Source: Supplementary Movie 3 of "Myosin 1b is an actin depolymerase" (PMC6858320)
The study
The authors use purified proteins, without cells, in gliding assays. Actin filaments lie on motors fixed to glass or bound to a lipid bilayer and are filmed by TIRF microscopy to measure their movement and length.

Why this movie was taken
It compares polymerizing filaments ("Pol. Fil.") at different ATP levels and densities of glass-anchored Myo1b. Actin is rabbit muscle actin, 10% labelled with Alexa594 (greyscale); the matching kymographs used 0.6 µM G-actin. Four panels: a, no Myo1b, 0.2 mM ATP; b, high-density Myo1b (8000 per µm²), 0.2 mM ATP; c, high-density Myo1b, 2 mM ATP; d, low-density Myo1b (400 per µm²), 2 mM ATP. Wide-field views come first, then close-ups of single filaments in the same layout; white arrows in the close-ups mark initial filament positions. The printed clock reads 0 in the first frame and 120 in the last, taken as seconds; it probably restarts at the close-ups. Kymographs used 1 image per 10 s. The scale bar is probably 5 µm.

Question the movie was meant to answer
Do the position and length of polymerizing filaments change over time, and does this differ with Myo1b, its density and ATP?

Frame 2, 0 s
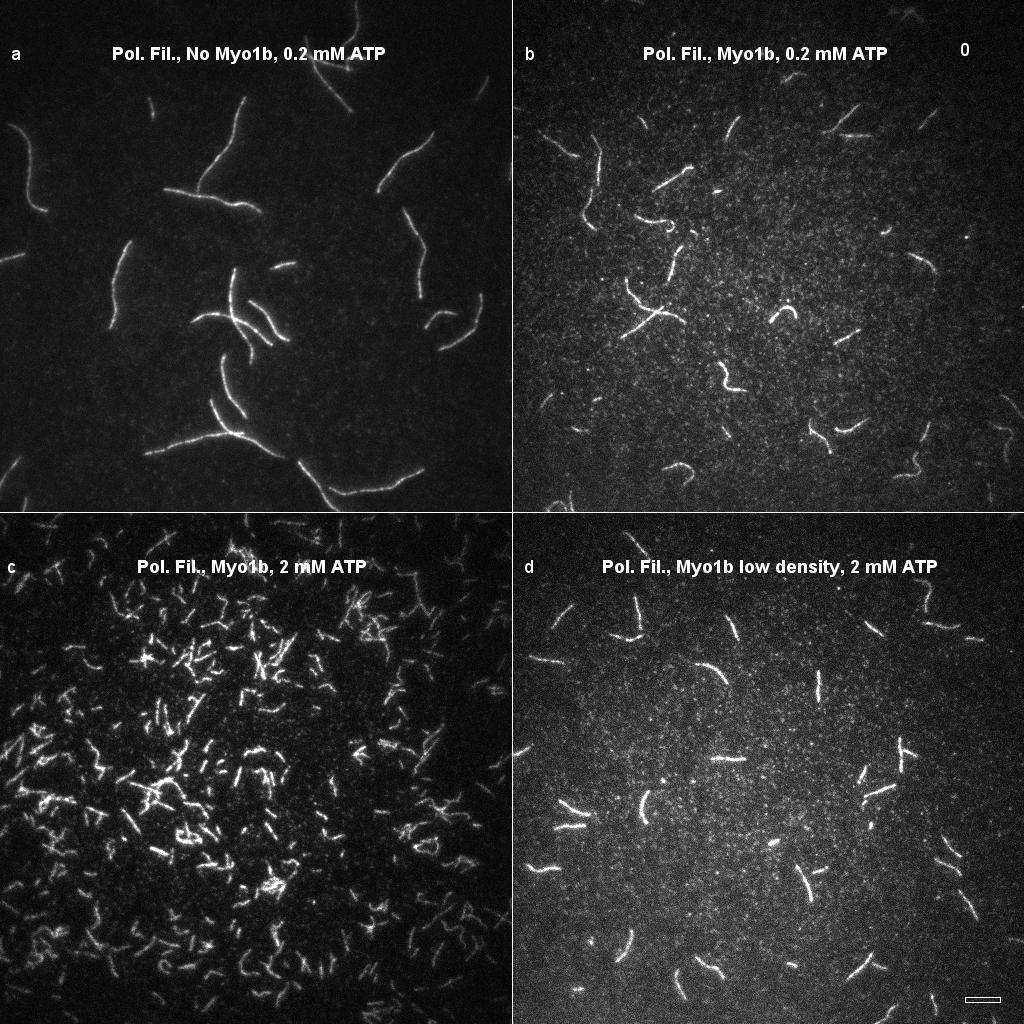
This is a stripped-down actomyosin system: rabbit actin filaments growing from a pool of monomers over glass-anchored Myo1b. Actin normally adds ATP-bound subunits fastest at its barbed end and more slowly at its pointed end. Myo1b, a single-headed motor, pulls toward the barbed end; because the motors are fixed, the filament should glide pointed end first, barbed end trailing. ATP releases each head from actin, so 0.2 versus 2 mM ATP should change how long heads stay bound and how fast filaments slide, while density sets how many heads share a filament. The experiment asks whether this pulling merely transports filaments or also alters their elongation.

At time zero every condition already contains assembled filaments. Without Myo1b they are long, often 10 µm or more if the bar is 5 µm, and gently curved. On dense Myo1b at 0.2 mM ATP they are shorter, several bent into hooks, perhaps by uneven motor forces. At 2 mM ATP they are short, numerous and crowded; on sparse Myo1b they are mostly short and fairly straight. These starting lengths cannot yet be credited to the motor, since nucleation and time since mixing may differ, and one frame shows neither gliding nor growth.

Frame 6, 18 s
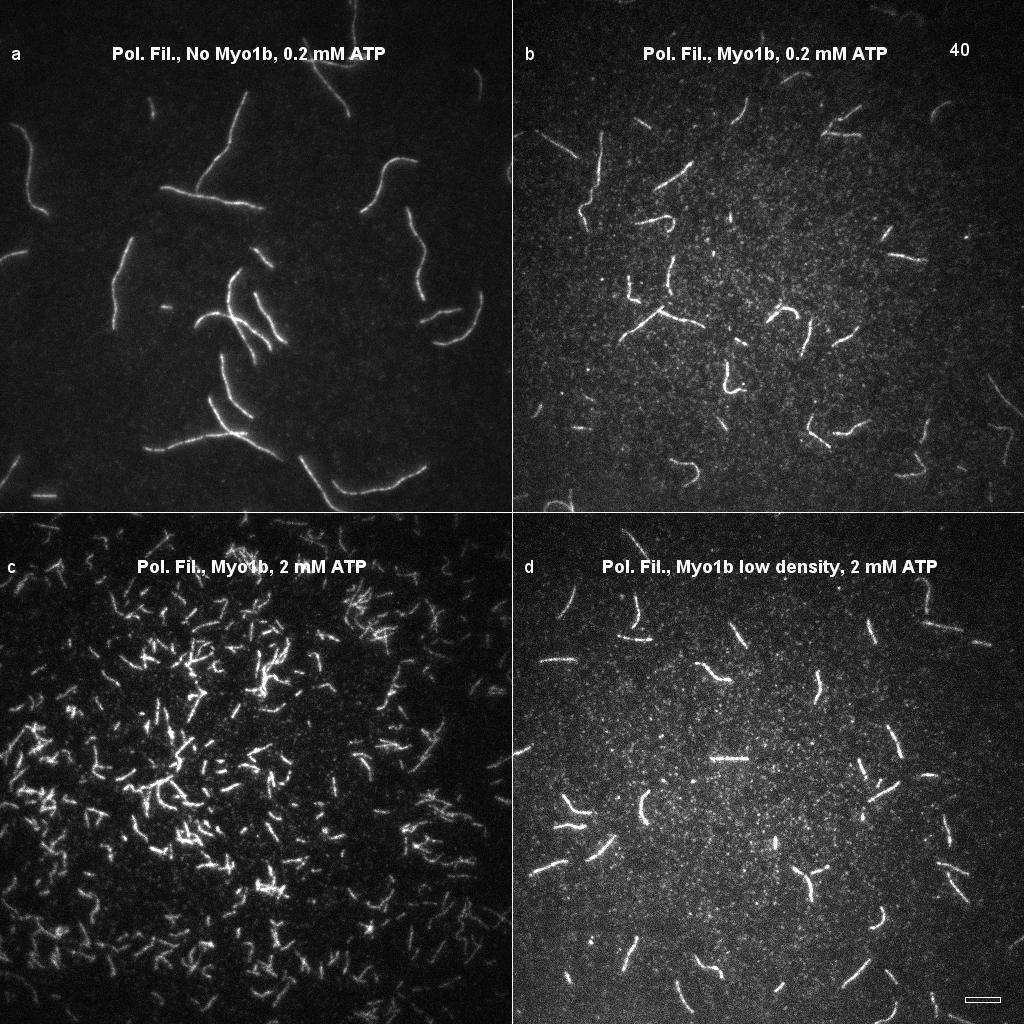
By 40 s on the printed clock, actin's behaviour depends on how many motors hold it. Without Myo1b, most filaments stay put while several gain roughly 0.5 µm at their ends, about what barbed-end addition from 0.6 µM actin would give; a few swing or drift, as expected of loosely held filaments.

On dense Myo1b at 0.2 mM ATP, some filaments travel. One that crossed a neighbour advances its leading end by roughly 2–3 µm, leaving a short bent piece near its former tail; it may have broken, but a separate filament is possible. The neighbour it crossed stays in place and gains about 0.5 µm. At 2 mM ATP the crowded field reorganises and most identities are lost, but one isolated filament that stays put keeps its length near 2.0 µm, where free growth would have added about 0.6 µm.

On sparse Myo1b, many filaments pivot and flex, probably about a few attachments, while others travel: one near the edge slides about 3 µm (roughly 75 nm/s). The central straight filament stays put and gains about 0.6 µm, mostly at one end, probably its barbed end. Filaments also appear abruptly at nearly full length, so they probably landed from solution.

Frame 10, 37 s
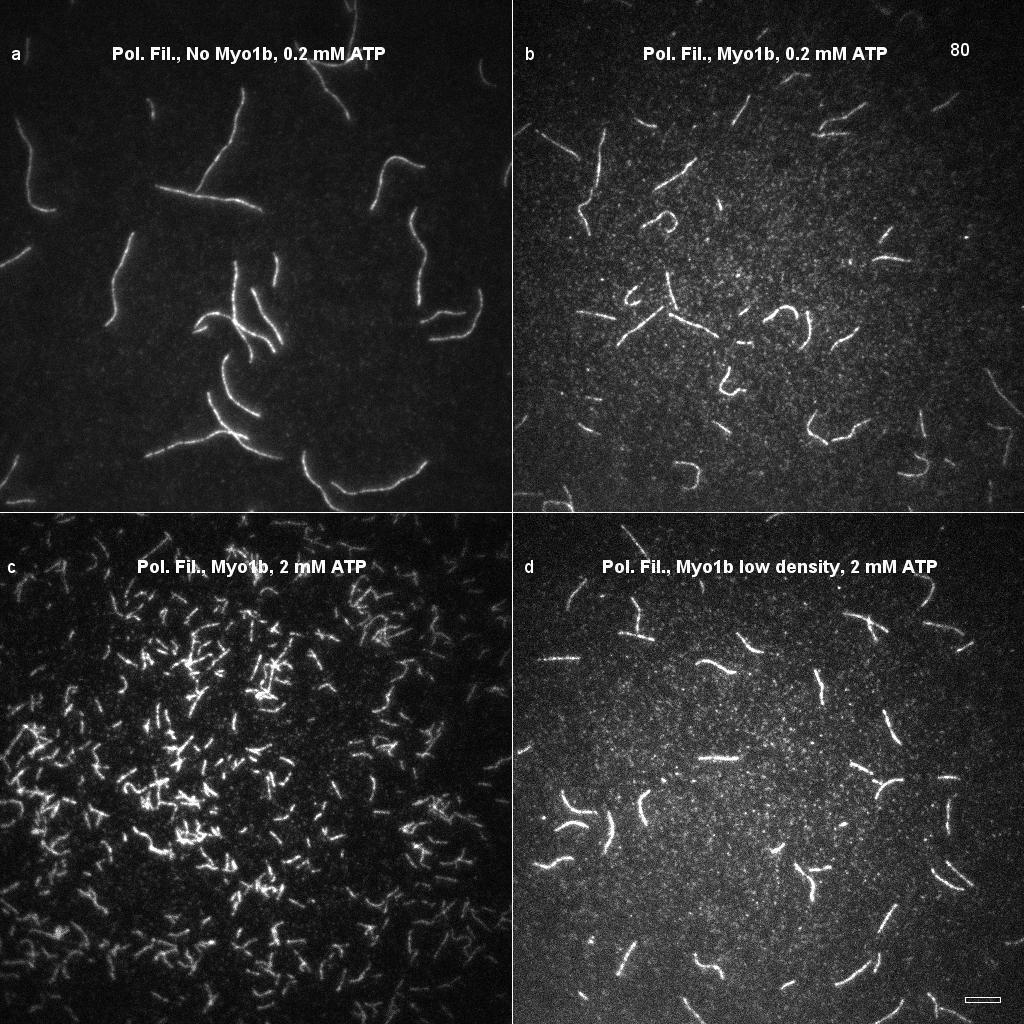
Myo1b is now clearly transporting actin on dense and sparse surfaces alike. On dense motors at 0.2 mM ATP, several filaments advance about 2 µm in 40 s on the printed clock (roughly 50 nm/s). One keeps its length near 5.8 µm as it glides toward the tail of the filament that crossed its neighbour; that filament moves both ends and gains about 0.6 µm. The bent piece left behind tightens into a hook, probably because motors push the rear while the front is held.

On sparse Myo1b, the central straight filament pauses, then slides lengthwise about 1.5 µm with only about 0.2 µm of length change. The end that had grown earlier now trails, as a barbed end should; others turn as they advance. Intermittent motor engagement could explain the pauses.

Without motors, filaments mostly pivot or shift and a few lengthen by up to 1 µm. A short one wanders about 6 µm and comes to lie against a long filament, so it is only loosely held. On dense motors at 2 mM ATP short filaments keep rearranging, and one about 3.6 µm long glides out of a cluster at about 70 nm/s. Short lengths fit suppressed elongation, but crowding hides most ends, and breakage or different nucleation could also keep filaments short.

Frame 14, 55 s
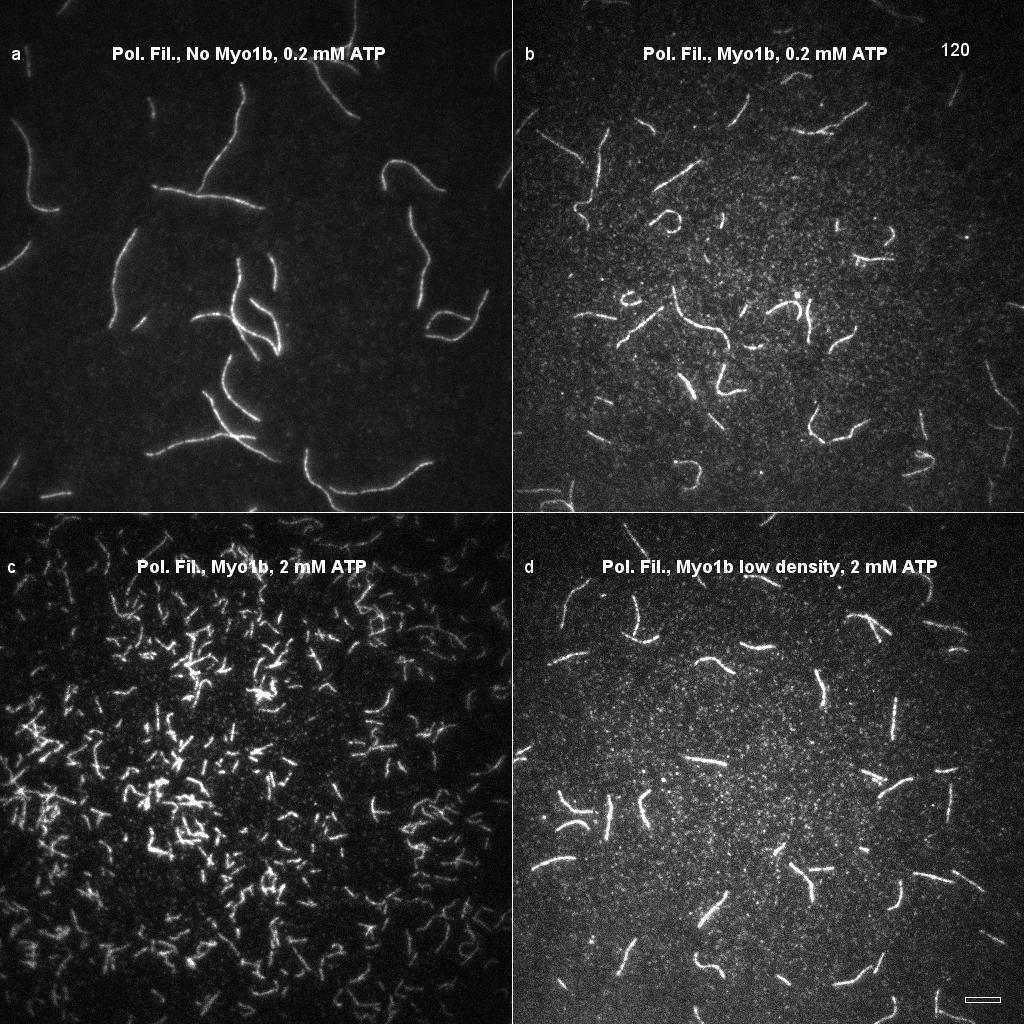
Over these 40 s on the printed clock, sparse Myo1b holds filaments intermittently while continuing to move some. The central straight filament glides about 1.8 µm farther in the same direction, gaining perhaps 0.3 µm; near its neighbours others pivot and straighten between curved and straight shapes, and one about 6 µm long appears at full length by 90 s, evidently landing from solution and then swinging.

On dense motors at 0.2 mM ATP, motion is uneven: some filaments slide 2–3 µm while hooked ones barely move, probably pinned. A separate filament gliding up from behind reaches the tail of the one that crossed its neighbour at 90 s, and the two then move as one continuous line; they may have joined end to end or merely overlap. The bent piece left earlier is not part of this line and stays apart as a hook, so breakage remains possible. One nearby filament gains perhaps 0.7 µm, so growth is not abolished at this ATP level.

Without motors, long filaments show small gains, but a hooked one shifts several micrometres, so displacement alone does not prove motor transport. At 2 mM ATP on dense motors, one filament glides about 3 µm (roughly 75 nm/s) yet stays near 3.6 µm long, and an isolated filament that has not moved still measures about 2.2 µm until the glider runs into it. Both suggest slowed elongation; crowding hides most of the others.

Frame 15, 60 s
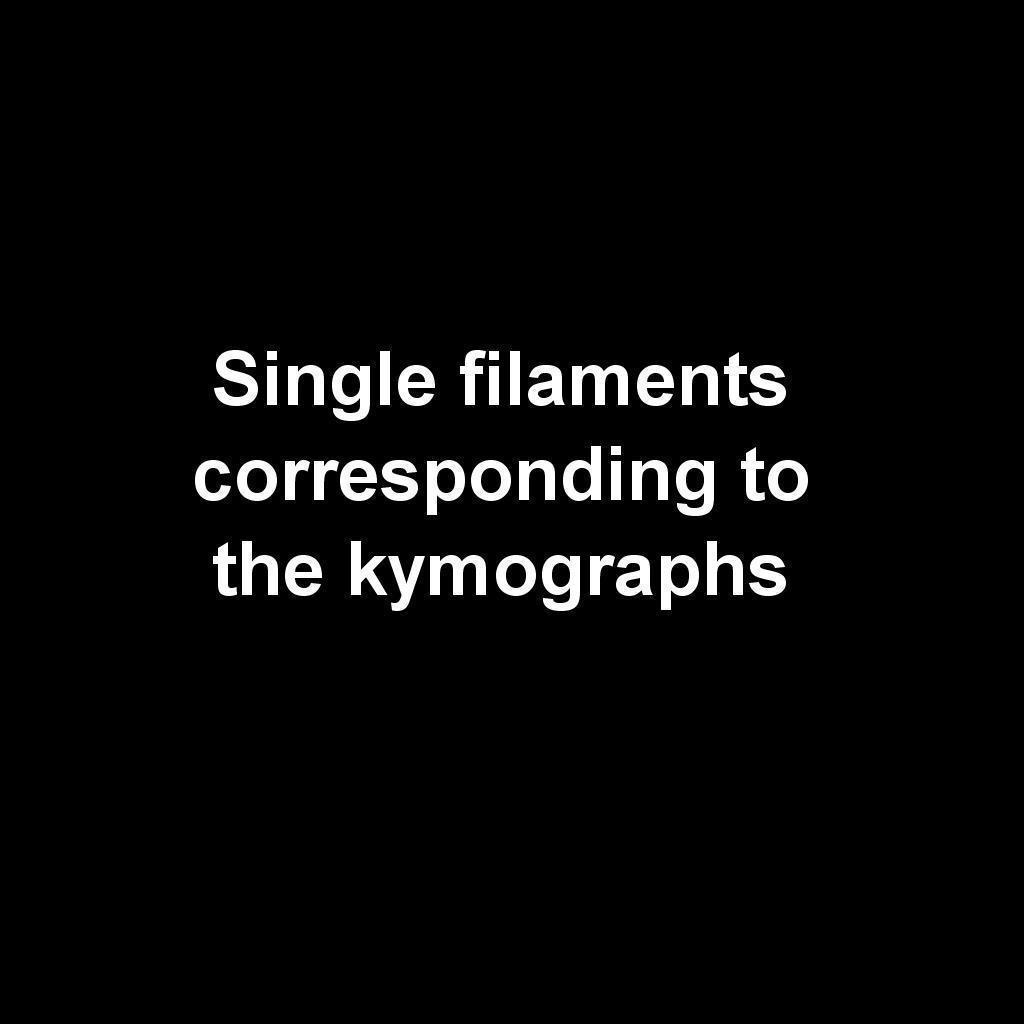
No actin is visible here, so this interval shows no new gliding, growth or breakage. The wide-field sequence has ended at 120 s on its printed clock, and a title introduces the single filaments used for the kymographs.

Following both ends of one filament can separate the two processes mixed in the wide fields. Myo1b transport alone should shift both ends equally, whereas polymerization should spread them apart. On a gliding filament the barbed end should trail, so new subunits would make it lag behind the pointed end. From published rate constants (11.6 subunits per µM per second on, 1.4 per second off; PMC4375888), free barbed-end growth in 0.6 µM actin should be about 15 nm/s, or nearly 2 µm in 120 s. A smaller gain on dense motors would suggest that Myo1b slows net elongation, especially at 2 mM ATP, where crowding has hidden most ends. These will be chosen examples, so they can illustrate a difference but not establish how common it is.

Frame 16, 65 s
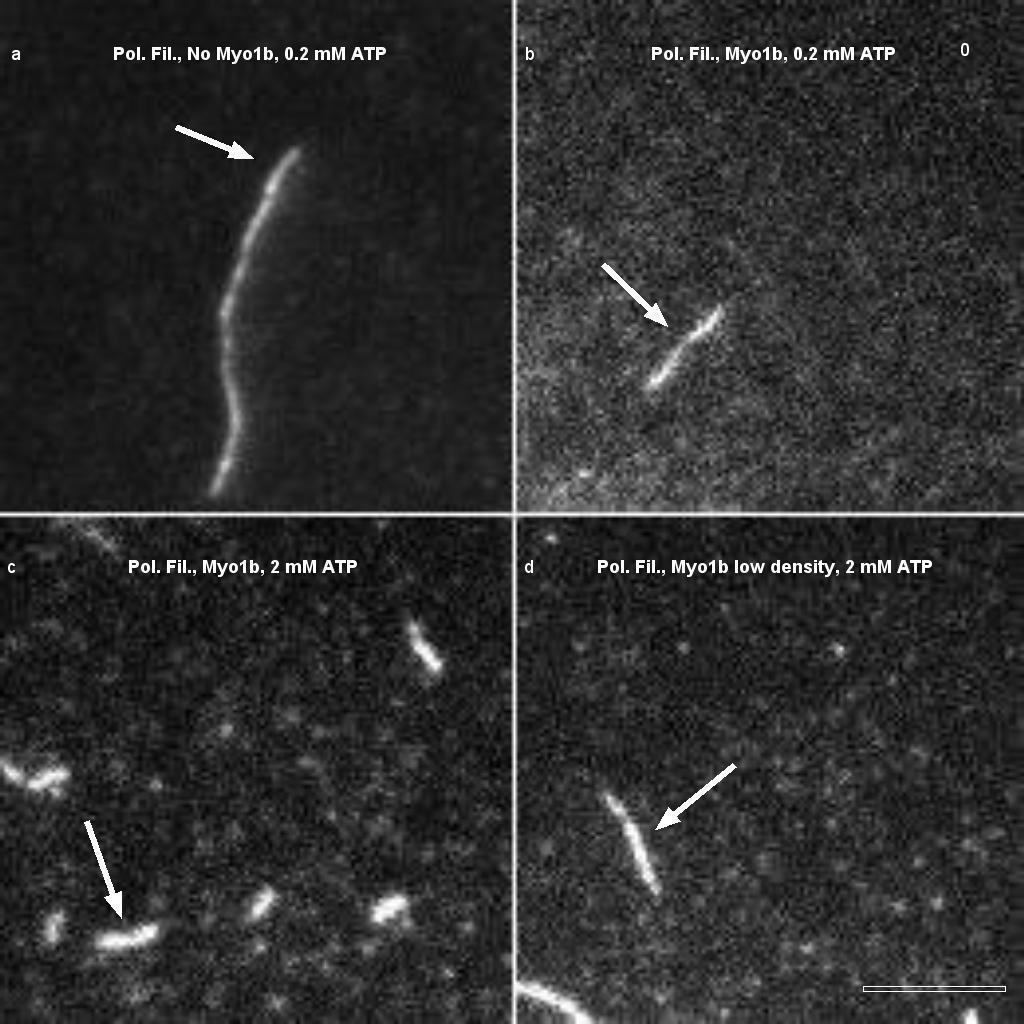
Each marked actin filament is now at its starting point: the printed clock has restarted at 0, so no gliding or growth can be read yet. The filament without Myo1b is one already seen in the wide field, shown again enlarged from its first moment, so it is a closer look and not a new example. If the bar is 5 µm, it is about 13 µm long, those on dense motors about 4 µm at 0.2 mM ATP and 2 µm at 2 mM, and the one on sparse motors about 4 µm. The neighbours on dense motors at 2 mM ATP are also short, but earlier nucleation, breakage or selection could explain that.

Subunits add only at the ends, so elongation rate should not depend on starting length; the fair comparison is micrometres gained, not percentage. If heads reach about 10 nm to either side, the dense surface offers roughly 160 motors per micrometre of filament and the sparse one about 8, though not all will be active or bound. The motor-free filament's lower end lies near the field edge, so growth there could soon leave view.

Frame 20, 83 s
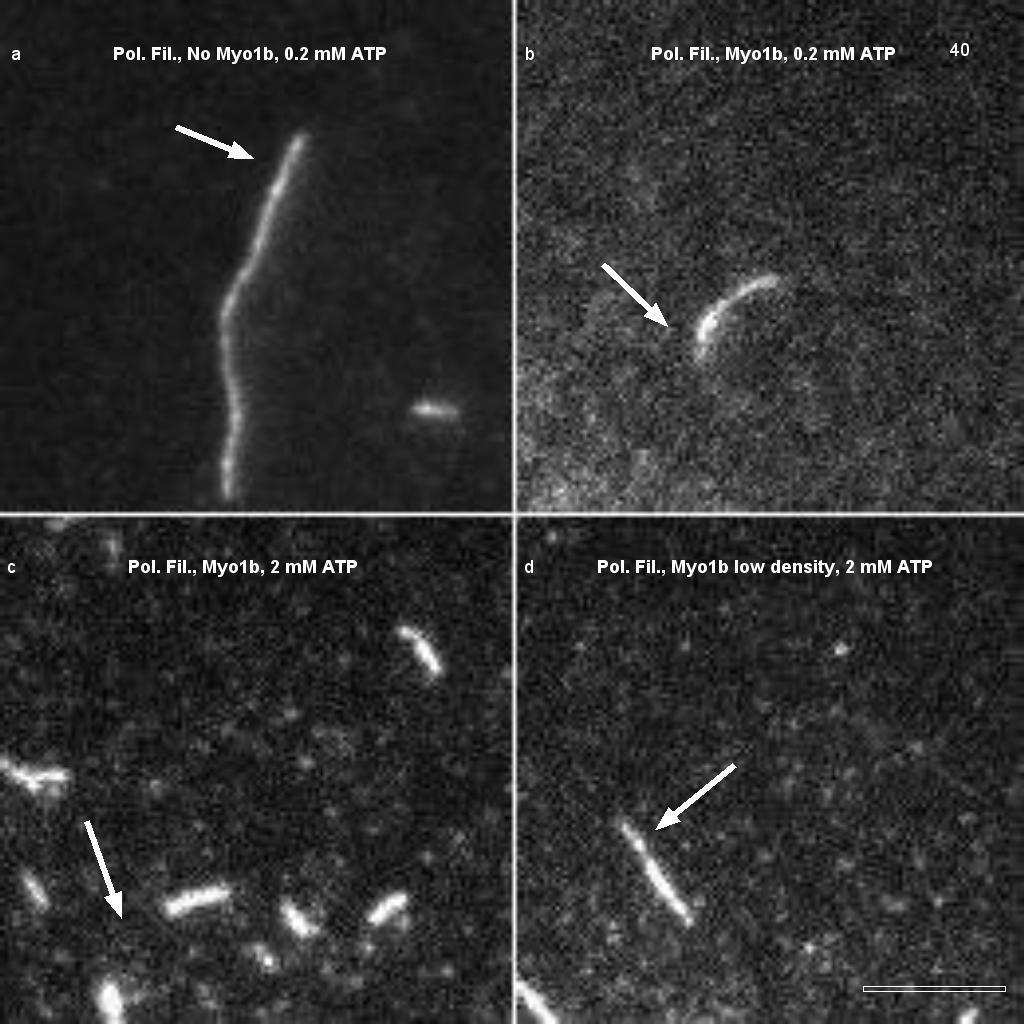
Following both ends now separates transport from growth. Without Myo1b, the actin filament elongates in place: its middle bends stay put while the end beside the arrow extends about 0.5 µm in 40 s on the printed clock. That matches the predicted 15 nm/s, so this is probably the barbed end. A short filament nearby landed from solution and swivels, loosely tethered.

On dense Myo1b at 0.2 mM ATP, motors move both ends about 2 µm (50 nm/s) as the leading end turns and the filament bows; length rises perhaps 0.4 µm, most of it in the last 10 s, so the rate is still uncertain. At 2 mM ATP, the marked filament slides about 2.7 µm (nearly 70 nm/s) yet stays close to 2.2–2.3 µm long, whereas free growth would have added about 0.6 µm. With both ends in plain view, this strengthens the wide-field hint of slowed elongation there. Two neighbours also travel about 1.4 µm, while others barely move.

On sparse Myo1b, the filament slides and pivots unevenly by 1–1.5 µm, gaining perhaps 0.3 µm.

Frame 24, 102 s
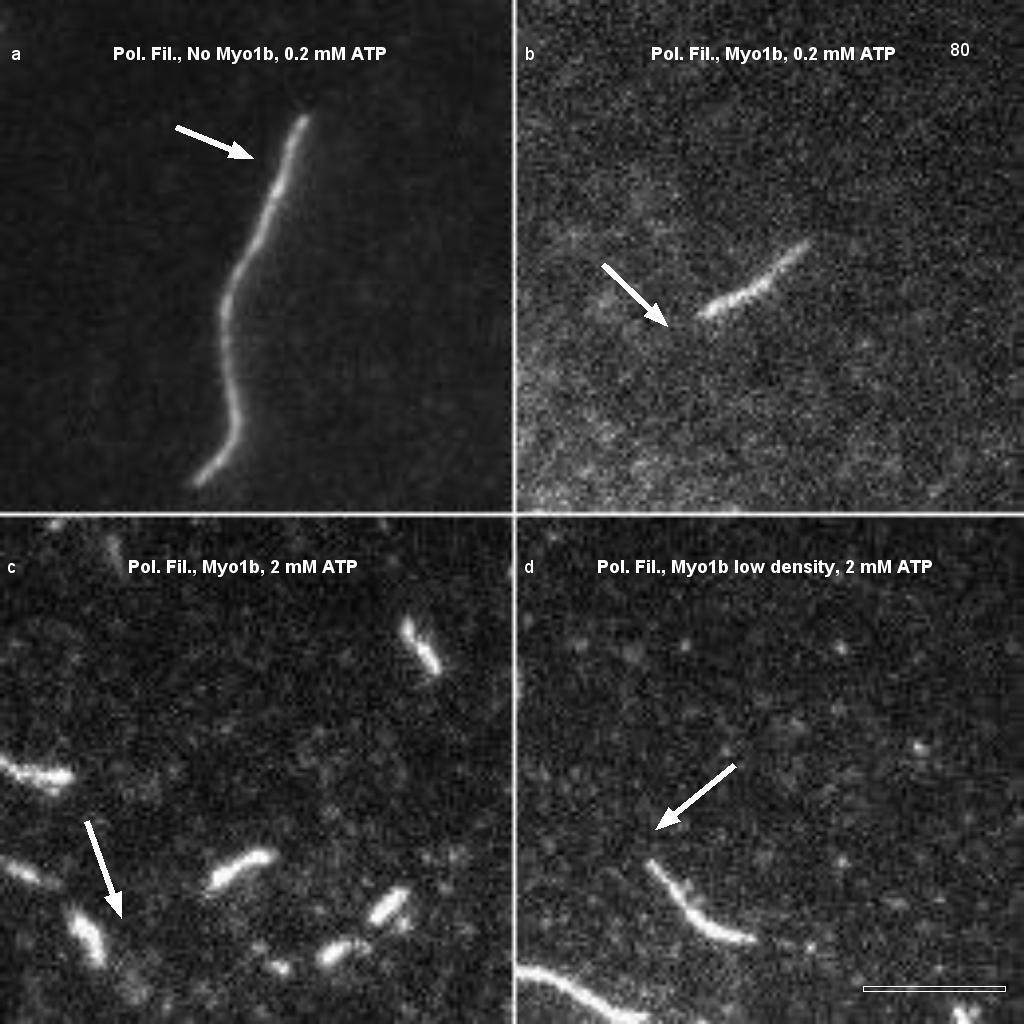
Myo1b on dense motors at 2 mM ATP carries its marked filament another 1.9 µm or so (about 45–50 nm/s, slow at first), yet both ends advance almost equally and length stays near 2.3 µm. Without Myo1b, the end beside the arrow adds another 0.7 µm, making about 1.2 µm in 80 s, while the opposite end swings back and forth without clear growth, as a slow pointed end would. The loosely held short filament has left this enlarged area; in the wide field of the same recording it drifts onward at these times, so it did not simply detach.

Suppressing that growth means offsetting roughly 5 subunits per second at the trailing, presumably barbed, end. Myo1b could hinder addition or hasten loss; length alone cannot say which.

On dense motors at 0.2 mM ATP, the filament slides about 1.6 µm, its tail swinging straight, and gains about 0.4 µm. On sparse motors, the filament jumps over 1 µm between 50 and 60 s, then nearly stops, supporting intermittent engagement; it gains about 0.5 µm. Each has now added about 0.8 µm in 80 s, clearly more than dense motors at 2 mM ATP allow and less than free growth. On dense motors at 2 mM ATP some neighbours pivot or stay put, while others travel 1–2 µm.

